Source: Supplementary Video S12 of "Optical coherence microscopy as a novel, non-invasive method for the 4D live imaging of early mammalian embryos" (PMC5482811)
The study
The authors build a label-free optical coherence microscope (OCM), which forms 3D images from back-scattered near-infrared light, and test it on living mouse and pig oocytes and embryos.

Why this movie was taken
It is the drug-treated half of a control/nocodazole comparison. A live, unlabelled F1 mouse zygote was kept in nocodazole (5 µg/ml, depolymerises microtubules; 1 h pre-treatment, then throughout filming). Panels: a, bright field; b-d, OCM sections in XY, XZ and YZ; e, 3D rendering with automatic segmentation (female pronucleus magenta, male blue; enlarged in insets); f-k, further OCM views labelled male or female PN (exact processing unsure). In OCM, cytoplasm is bright and speckled, nuclei are darker, and nucleoli are blackish spots inside them; large white patches are probably lipid droplets. Coloured ticks and arrows at panel edges appear to mark section positions. The text gives 30 s between 3D datasets and about 2.5 h of filming; the movie prints only frame numbers (1 to 248). Scale bar 30 µm.

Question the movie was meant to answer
With microtubules disrupted, what do the male and female pronuclei do over time, and where do they lie relative to each other and to the cell?

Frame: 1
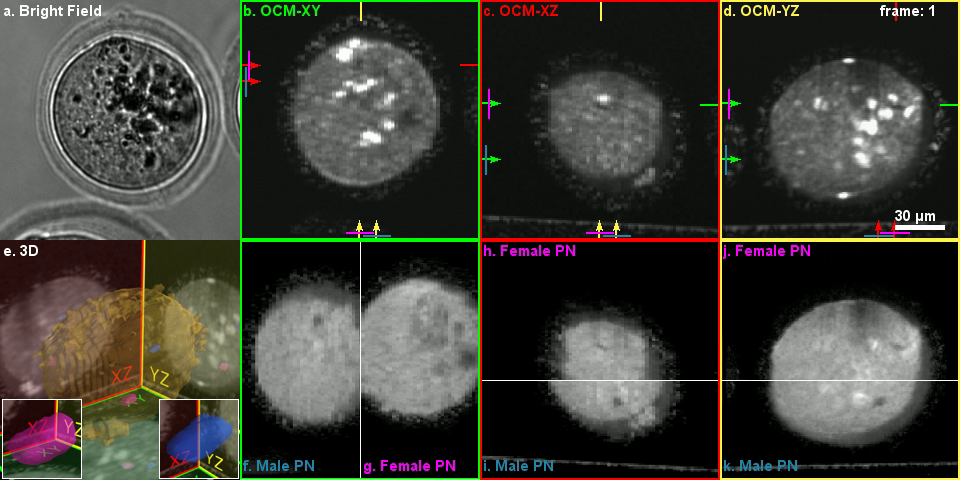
A fertilised mouse egg carries its two parental genomes in separate pronuclei. Each builds an envelope around its chromatin, swells as it imports proteins, and forms nucleolus precursor bodies. Normally both start away from the centre, the female by the second meiotic spindle and the male in the fertilisation cone under the cortex, then move inward and draw together near the cell centre before the first mitosis. In other mouse zygotes an actin-driven push moves the male inward early, while microtubules and dynein do much of the later transport (PMC7864974); mouse sperm bring no functional centrioles. Nocodazole removes the microtubules, testing which steps of growth and migration survive without them.

This zygote is one intact, rounded cell inside its zona, with probable lipid droplets clustered on one side. Its pronuclei are still small: the segmentation marks two tiny bodies, suggesting an early stage of formation. They lie roughly 35 µm apart, mostly in depth, about 30 and 26 µm from the cell centre, so they have not met. I call the one farther from the dish the upper pronucleus. The section labels name it female but the 3D colouring makes it male, so its sex is open. A small bright mass beside the cell, nearer the lower pronucleus, may be a polar body; if it is the second one, the lower pronucleus would be the female. Drug pre-treatment has already ended, but one frame cannot show its effect.

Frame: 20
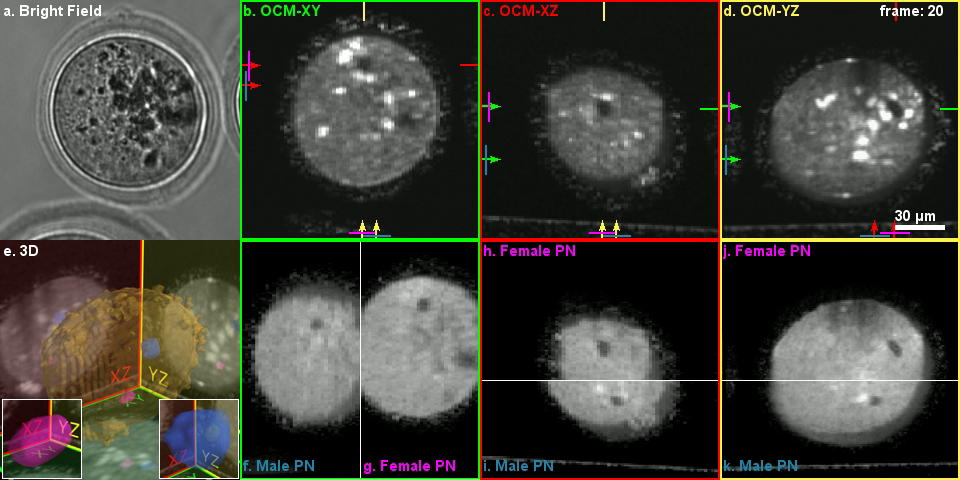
The upper pronucleus is taking shape without a normal microtubule network. At frame 1 its position held only faint, patchy darkening, but from about frame 7 it resolves into a compact dark body, and by frame 20 it is distinct in all three planes, roughly 8–9 µm across and lying among the lipid droplets. Its segmented outline becomes fuller and rounder. The lower pronucleus, already a small dark spot of about 6 µm, changes little. This fits the envelope enclosing the chromatin and importing proteins through nuclear pores, so the nucleus excludes the scattering cytoplasm; nocodazole evidently does not block this early step. The darkening is gradual, so it is more than a change in where the section falls.

Migration is minimal: the upper pronucleus settles about 1–2 µm deeper and the lower shifts about 2 µm sideways, leaving them still roughly 35 µm apart. Such drift over about 10 minutes could be actin-driven or passive. Droplets changing in the XY section partly reflect the plane following the upper pronucleus, so they are weak evidence for cytoplasmic flow.

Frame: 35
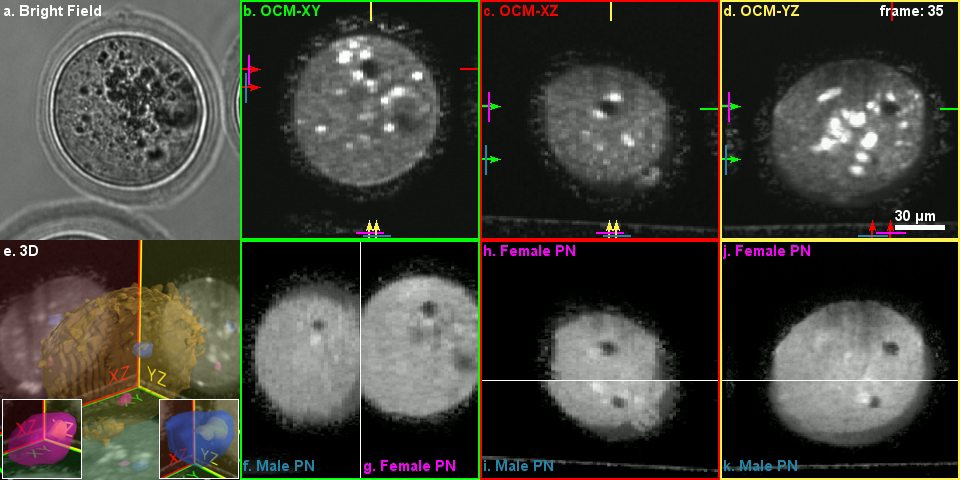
The upper pronucleus rounds up and darkens. Its elongated profile becomes a rounder body about 10 µm across, only slightly larger than before, and a darker spot, probably a nucleolus precursor body, now stands out inside it. The envelope is therefore filling out, most likely through continued nuclear import and membrane addition, which do not appear to need an intact microtubule array. The lower pronucleus does much the same at smaller size, gaining about 1 µm to reach 7–8 µm and darkening too.

The upper pronucleus shifts gradually by about 4–5 µm in 15 frames (roughly 7–8 minutes), while the lower moves only 1–2 µm. Much of the upper one's path runs sideways, aligning it with the lower, with only about 2 µm directed inward. Their depth gap of about 32 µm is unchanged, so they remain about 34 µm apart. Droplets near the upper pronucleus rearrange in an XY section held at constant depth, which makes real cytoplasmic movement more plausible than before; actin-driven flow could be carrying the pronucleus, but residual microtubules or slow cell rotation cannot be excluded.

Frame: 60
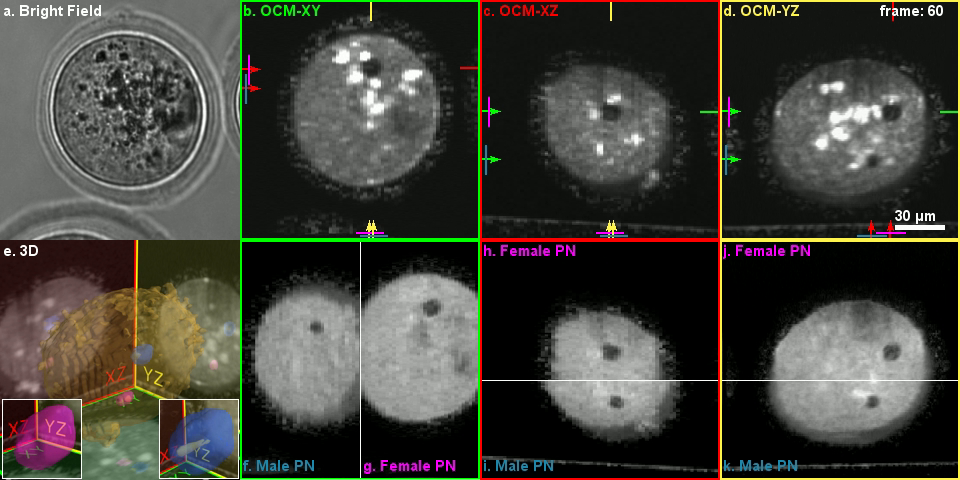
The upper pronucleus keeps swelling and now edges inward, while the lower barely moves. The upper envelope expands from about 10 to 11–12 µm across, with the probable nucleolus precursor body still visible inside. The lower pronucleus becomes a crisper, rounder body of about 8 µm. Continued nuclear import would explain both, and it evidently continues under nocodazole.

The upper pronucleus drifts about 2.5–3 µm deeper, toward the mid-depth of the cell, mostly after about frame 48; averaged over the interval this is roughly 0.2 µm/min if datasets are 30 s apart, slower than its earlier sideways shift. This narrows the separation from about 34 to 31–32 µm, but the two remain far apart and off-centre. Lipid droplets also gather on its inward side. The XY section follows it, which explains part of this, but granules in bright field spread toward the cell centre too, so the cytoplasm is probably being stirred. Actin-driven flow could carry droplets and pronucleus together; residual microtubules remain possible. Fast, directed convergence is absent, as expected without microtubule–dynein transport.

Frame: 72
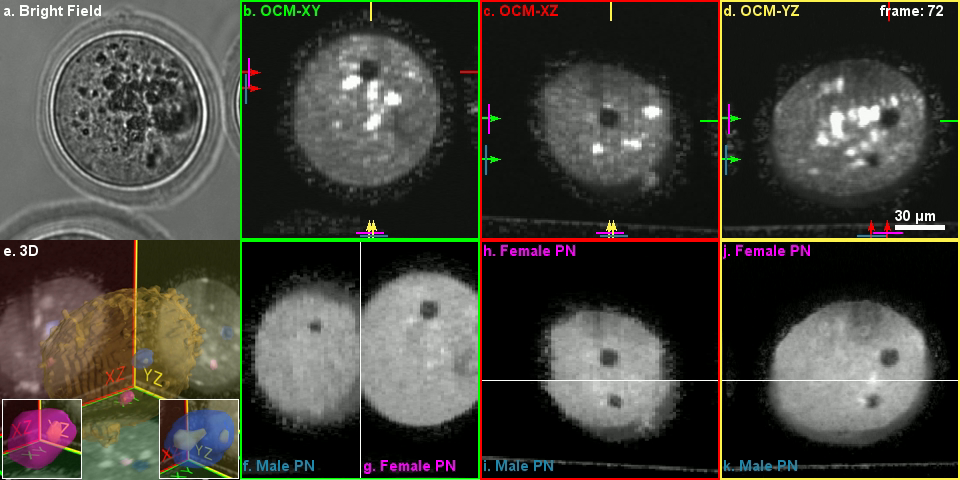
The upper pronucleus moves inward faster while the lower stays put, so the gap between them is now closing almost entirely through the upper one's movement. It shifts about 4 µm toward the cell's mid-depth and about 1.5 µm toward its centre laterally, travelling at roughly 0.7 µm/min if datasets are 30 s apart and nearing the cell centre at about 0.4 µm/min. Their separation falls from about 31 to 27–28 µm. Inward transport therefore persists under nocodazole, although this pronucleus remains well off-centre. Whole-cell rotation cannot explain it, because rigid motion would not shorten the distance between pronuclei.

Actin-based pushing or flow is a plausible driver: in other mouse zygotes the early fast inward phase, about 0.4 µm/min, is actin-dependent and not slowed by nocodazole (PMC7864974), though whether this burst is that phase is a guess and residual microtubules could still contribute. Droplets also rearrange in the YZ section, whose position does not change, supporting some cytoplasmic movement; those leaving the XY section partly reflect its deeper plane. The upper pronucleus stays near 12 µm and the lower near 8–9 µm, so any growth is small here.

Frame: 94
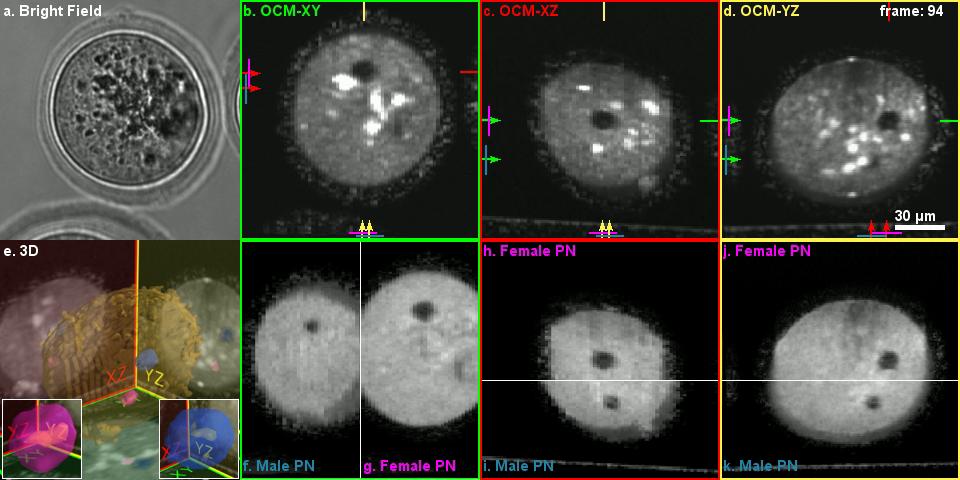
The upper pronucleus's approach to the lower has nearly stalled, while both keep growing. The upper envelope swells from about 12 to 13–14 µm across, with a darker probable nucleolus precursor body inside, and the lower reaches roughly 9–10 µm. Continued import of nuclear proteins could drive both, so growth proceeds independently of migration.

Over 22 frames (about 11 minutes at 30 s each), the upper pronucleus moves only 1–2 µm deeper, mostly in the first few minutes. It shifts 3–4 µm sideways, and the lower drifts about 2 µm the same way. Their separation stays near 26–28 µm, and the upper pronucleus remains over 20 µm off-centre. This shared drift suggests bulk cytoplasmic movement or a slight cell roll rather than active convergence.

Lipid droplets also rearrange beside the upper pronucleus in the XZ section, whose position does not change, supporting local cytoplasmic movement, perhaps actin-driven. The abrupt YZ change near the end partly reflects that section following the pronucleus. The earlier burst was thus not sustained, as might be expected without steady microtubule-based transport.

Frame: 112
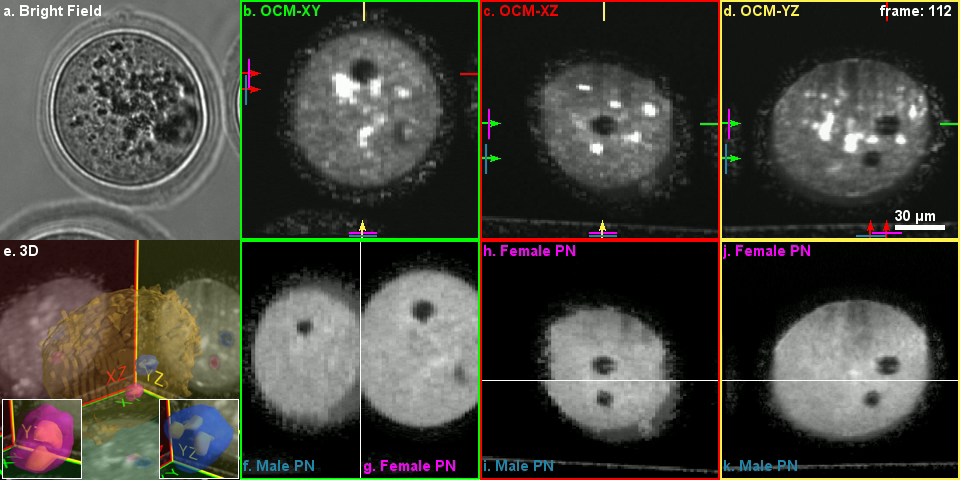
The pronuclei resume a slow approach, and the lower one now takes part. Over 18 frames (about 9 minutes at 30 s each), the lower pronucleus drifts about 4 µm sideways, which cancels their offset along that axis, and may rise slightly; the upper moves 2–3 µm toward mid-depth. Along the other lateral axis they are still about 10 µm out of line. Their separation falls from roughly 26–28 to 23 µm, mostly because the depth gap narrows. Rigid cell rotation cannot account for this shortening, although a slight roll could add to the lower one's drift. Uneven actin-driven flow is a plausible cause, with residual microtubules still possible.

Both pronuclei also continue to swell slowly, the upper to about 14 µm and the lower to about 11 µm, consistent with ongoing nuclear import. The upper now shows patchy dark structure inside, possibly more than one nucleolus precursor body. The sudden droplet change in YZ at the end mainly reflects a shifted section, not sudden flow. The pronuclei remain clearly unapposed and the upper one is still off-centre.

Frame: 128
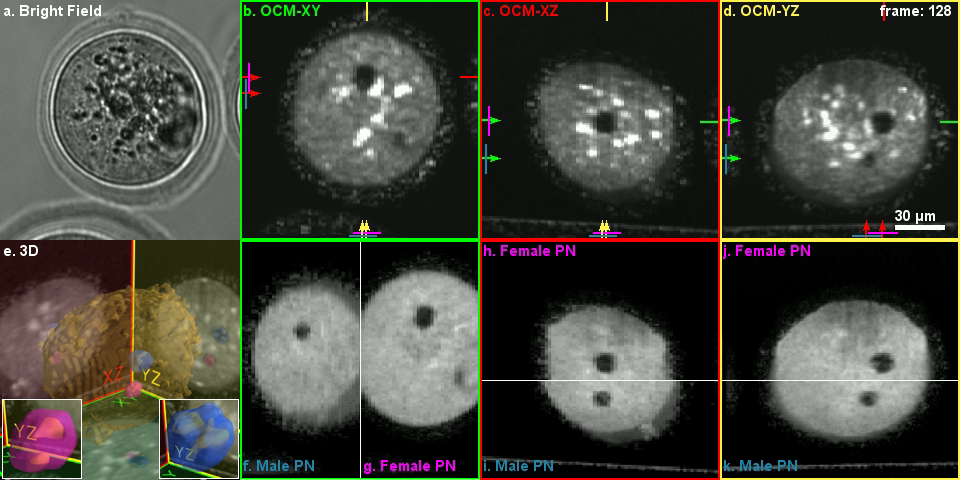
The pronuclei stop converging and are carried together toward the middle of the cell. Over 16 frames (about 8 minutes at 30 s each), both drift roughly 2–3 µm in the same direction, toward the cell's midline, so this shared shift brings them inward but no closer to each other. The approach lasts only until about frame 116, at roughly 22–23 µm. The upper pronucleus also slides about 2 µm out of line with the lower and, from about frame 118, moves nearly 2 µm back away from its depth. Their separation ends near 24–25 µm, a change near the measuring limit. Brief gains that stall or slip back suggest weak, unsteady forces, plausibly actin-driven cytoplasmic flow or a slight cell roll, rather than sustained pulling along microtubules.

Granules in bright field are redistributed too, supporting cytoplasmic stirring; the lower pronucleus fades from YZ only because that section now follows the upper. Growth is slight, with the upper near 14–15 µm and the lower near 11 µm. The upper is close to mid-depth but still about 20 µm off-centre laterally.

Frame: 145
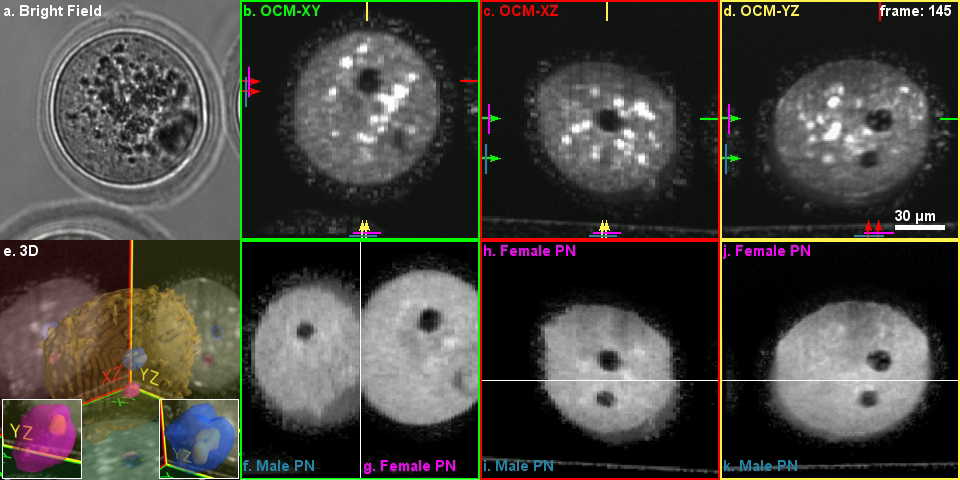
The upper pronucleus comes more nearly into line above the lower without getting closer. Over 17 frames (about 8.5 minutes at 30 s each), it moves about 2 µm toward the cell's lateral centre, mostly before frame 137, while the lower ends about 1 µm or less the opposite way. This narrows their larger sideways offset from about 9–10 to 6–7 µm; the 2 µm offset along the other axis remains. The upper also retreats 1–1.5 µm from the lower's depth, so their separation stays near 24–25 µm. Without a microtubule array to hold direction, small displacements largely cancel out; uneven actin-driven flow could produce them, though residual microtubules remain possible.

Droplets rearrange in the YZ section, whose marked position is unchanged, supporting continued cytoplasmic stirring. The lower pronucleus reappears there beneath the upper, which suggests a slight sideways drift.

The upper reaches about 15 µm and the lower about 12 µm, so swelling continues slowly. Several dark spots now surround a brighter interior in the upper, strengthening the case for multiple nucleolus precursor bodies. It remains about 17 µm off-centre laterally, and the pronuclei are unapposed.

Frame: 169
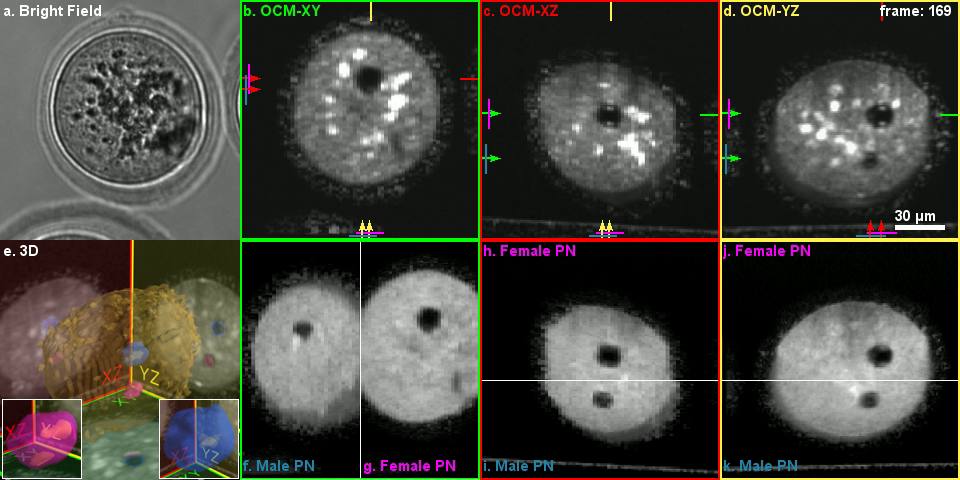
The upper pronucleus slips back from the lower, undoing part of the earlier approach. It retreats about 3 µm from the lower's depth, mostly before frame 157, and then holds there while the lower's depth hardly changes. A late sideways shift of about 2 µm takes it slightly out of line, so their separation widens from about 25 to 28 µm. The upper ends about 1 µm farther from the cell centre.

Lipid droplets tend the opposite way. In YZ, whose marked position is unchanged until near the end, they settle on average by 1–2 µm toward the lower pronucleus's depth, and XZ shows a similar, larger shift. This modest counter-movement favours internal cytoplasmic circulation, plausibly actin-driven, over rigid cell roll. Without microtubules holding them together, such flow could separate the pronuclei as easily as join them.

The upper enlarges slightly, to about 16 µm, and the lower stays near 12 µm. The upper's interior turns more uniformly dark and its separate spots are no longer resolved. In other mouse zygotes several nucleolus precursors fuse into one (PMC6101414), but a different section through it could look the same.

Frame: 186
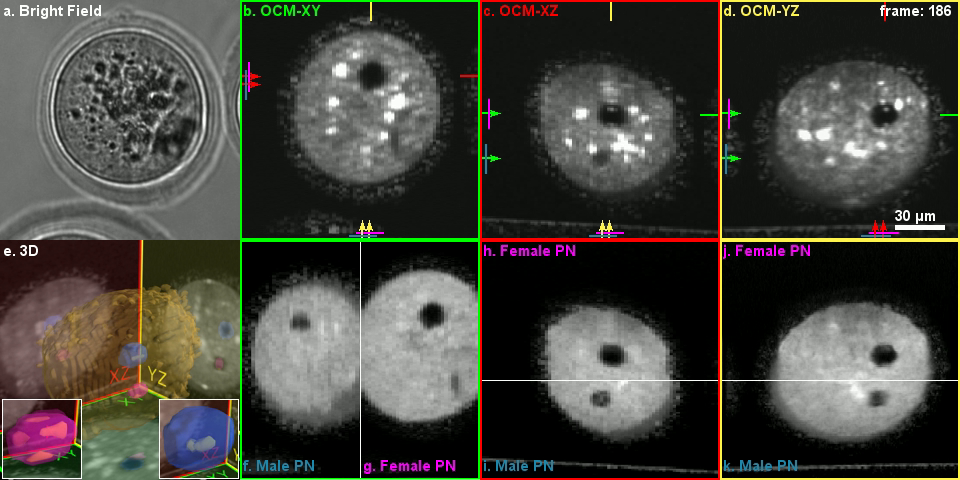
The pronuclei keep drifting without converging. Over 17 frames (about 8.5 minutes at 30 s each), the lower moves roughly 3–4 µm in the direction that brings it more nearly beneath the upper, while the upper creeps about 1–2 µm the same way. That direction is outward, so both lose about 2 µm of centring and the upper is again about 20 µm off-centre laterally. A small loss of alignment along the other lateral axis offsets the gain. Their depth gap of about 27 µm does not change, so they remain some 27–28 µm apart: the retreat has stopped, but no approach has begun.

Lipid droplets continue to sink, by about 3 µm on average, toward the lower pronucleus's depth in YZ, whose marked position is fixed, and spread beneath the upper in XZ. This persistence supports slow internal circulation, plausibly actin-driven, that carries contents sideways without bringing the pronuclei together.

The upper is about 16 µm across and the lower about 12 µm, so growth is slight. The upper's interior stays mostly dark, with a bright spot toward its upper pole that may be reflection from an internal or envelope surface; separate nucleolus precursors are not resolved.

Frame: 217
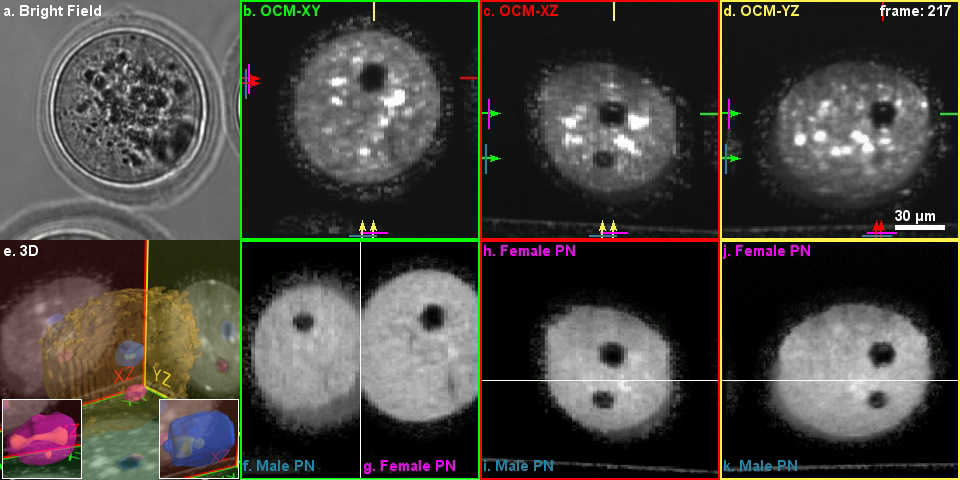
Both pronuclei are close to standstill: neither approaches nor retreats in a sustained way over 31 frames (about 15 minutes at 30 s each). The upper edges about 1–2 µm toward the cell's lateral centre, leaving it about 19 µm off-centre, and the lower shifts by 2 µm at most. A brief retreat of the upper by about 1 µm in depth reverses. Their depth gap of about 27 µm, and a separation of 27–28 µm, therefore persist. A late sideways jump of the upper one's marker, nearly 4 µm in one frame, is matched only by a gradual 1 µm drift of its body, so it mostly reflects re-placement of the section.

The cytoplasm is not similarly still. Lipid droplets gather on both sides of the upper pronucleus near its depth in XZ, whose position shifts only slightly, so the earlier sinking is not a lasting one-way flow. Actin could stir droplets this way without producing the sustained directional force needed to bring pronuclei together.

Growth is slow, to about 16–17 µm for the upper and 13 µm for the lower, which also looks darker and rounder. The segmented precursor outlines are too variable to establish fusion.

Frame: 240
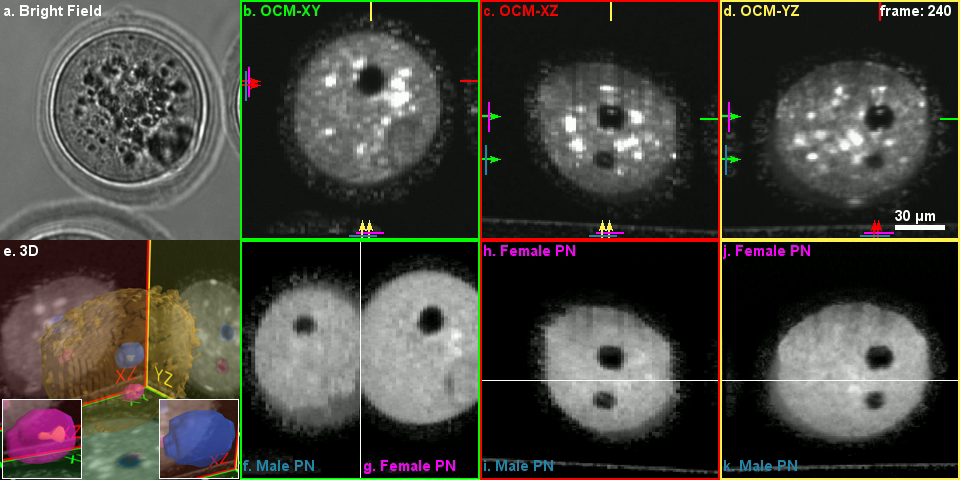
The upper pronucleus resumes a weak inward drift, ending the near-standstill. Over 23 frames (about 11.5 minutes at 30 s each), it moves roughly 2 µm laterally toward the cell centre and about 2 µm toward the lower one's depth, while the lower shifts 1–2 µm laterally the same way. It also slides about 1 µm back toward alignment along the other axis; the lower one's outline reappears beneath it in YZ, but mainly because that section moves back at about frame 229. Their separation falls from about 28 to 26 µm, barely above the measuring limit and still far from apposition; the upper remains about 17 µm off-centre laterally.

Lipid droplets regroup gradually beside and beneath it in XY and XZ, although both sections follow it slightly. Cytoplasmic stirring, plausibly actin-driven, therefore continues but yields only small, unsteady gains without the usual microtubule array.

The upper reaches about 17 µm and the lower stays near 13 µm, so growth has slowed greatly. Both pronuclei remain intact. The segmented inner bodies of the upper pronucleus disappear, but its dark interior persists, so precursor loss is not established.

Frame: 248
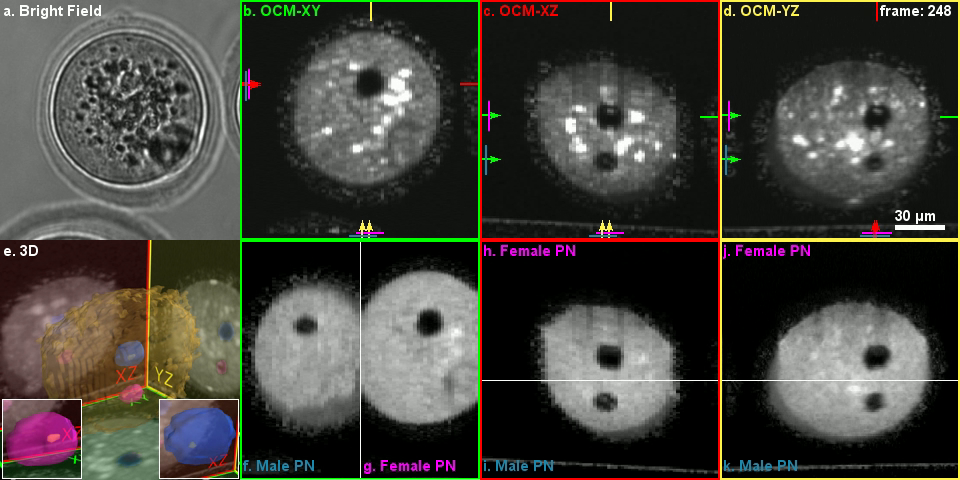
The pronuclei end the recording unapposed. Over about 4 minutes, the upper one shifts roughly 1–1.5 µm toward the cell's lateral centre, lining up better with the lower along that axis, but is still about 16 µm off-centre laterally. Their depth gap, and so their separation, stays near 26–27 µm, leaving about 12 µm of cytoplasm between their envelopes.

Lipid droplets beside and beneath the upper pronucleus regroup, partly because the sections follow it, consistent with continued weak, probably actin-driven stirring. Both envelopes remain intact at about 17 and 13 µm; the segmented inner bodies flicker, so they show no precursor fusion or loss. Growth therefore continued under nocodazole, whereas movement gave only partial, unsteady approach, as expected if microtubules normally sustain convergence. The upper pronucleus, which did most of the moving, is the larger one; mouse male pronuclei are usually the larger (PMC7864974) and the 3D colouring agrees, so it is probably the male despite the section labels.

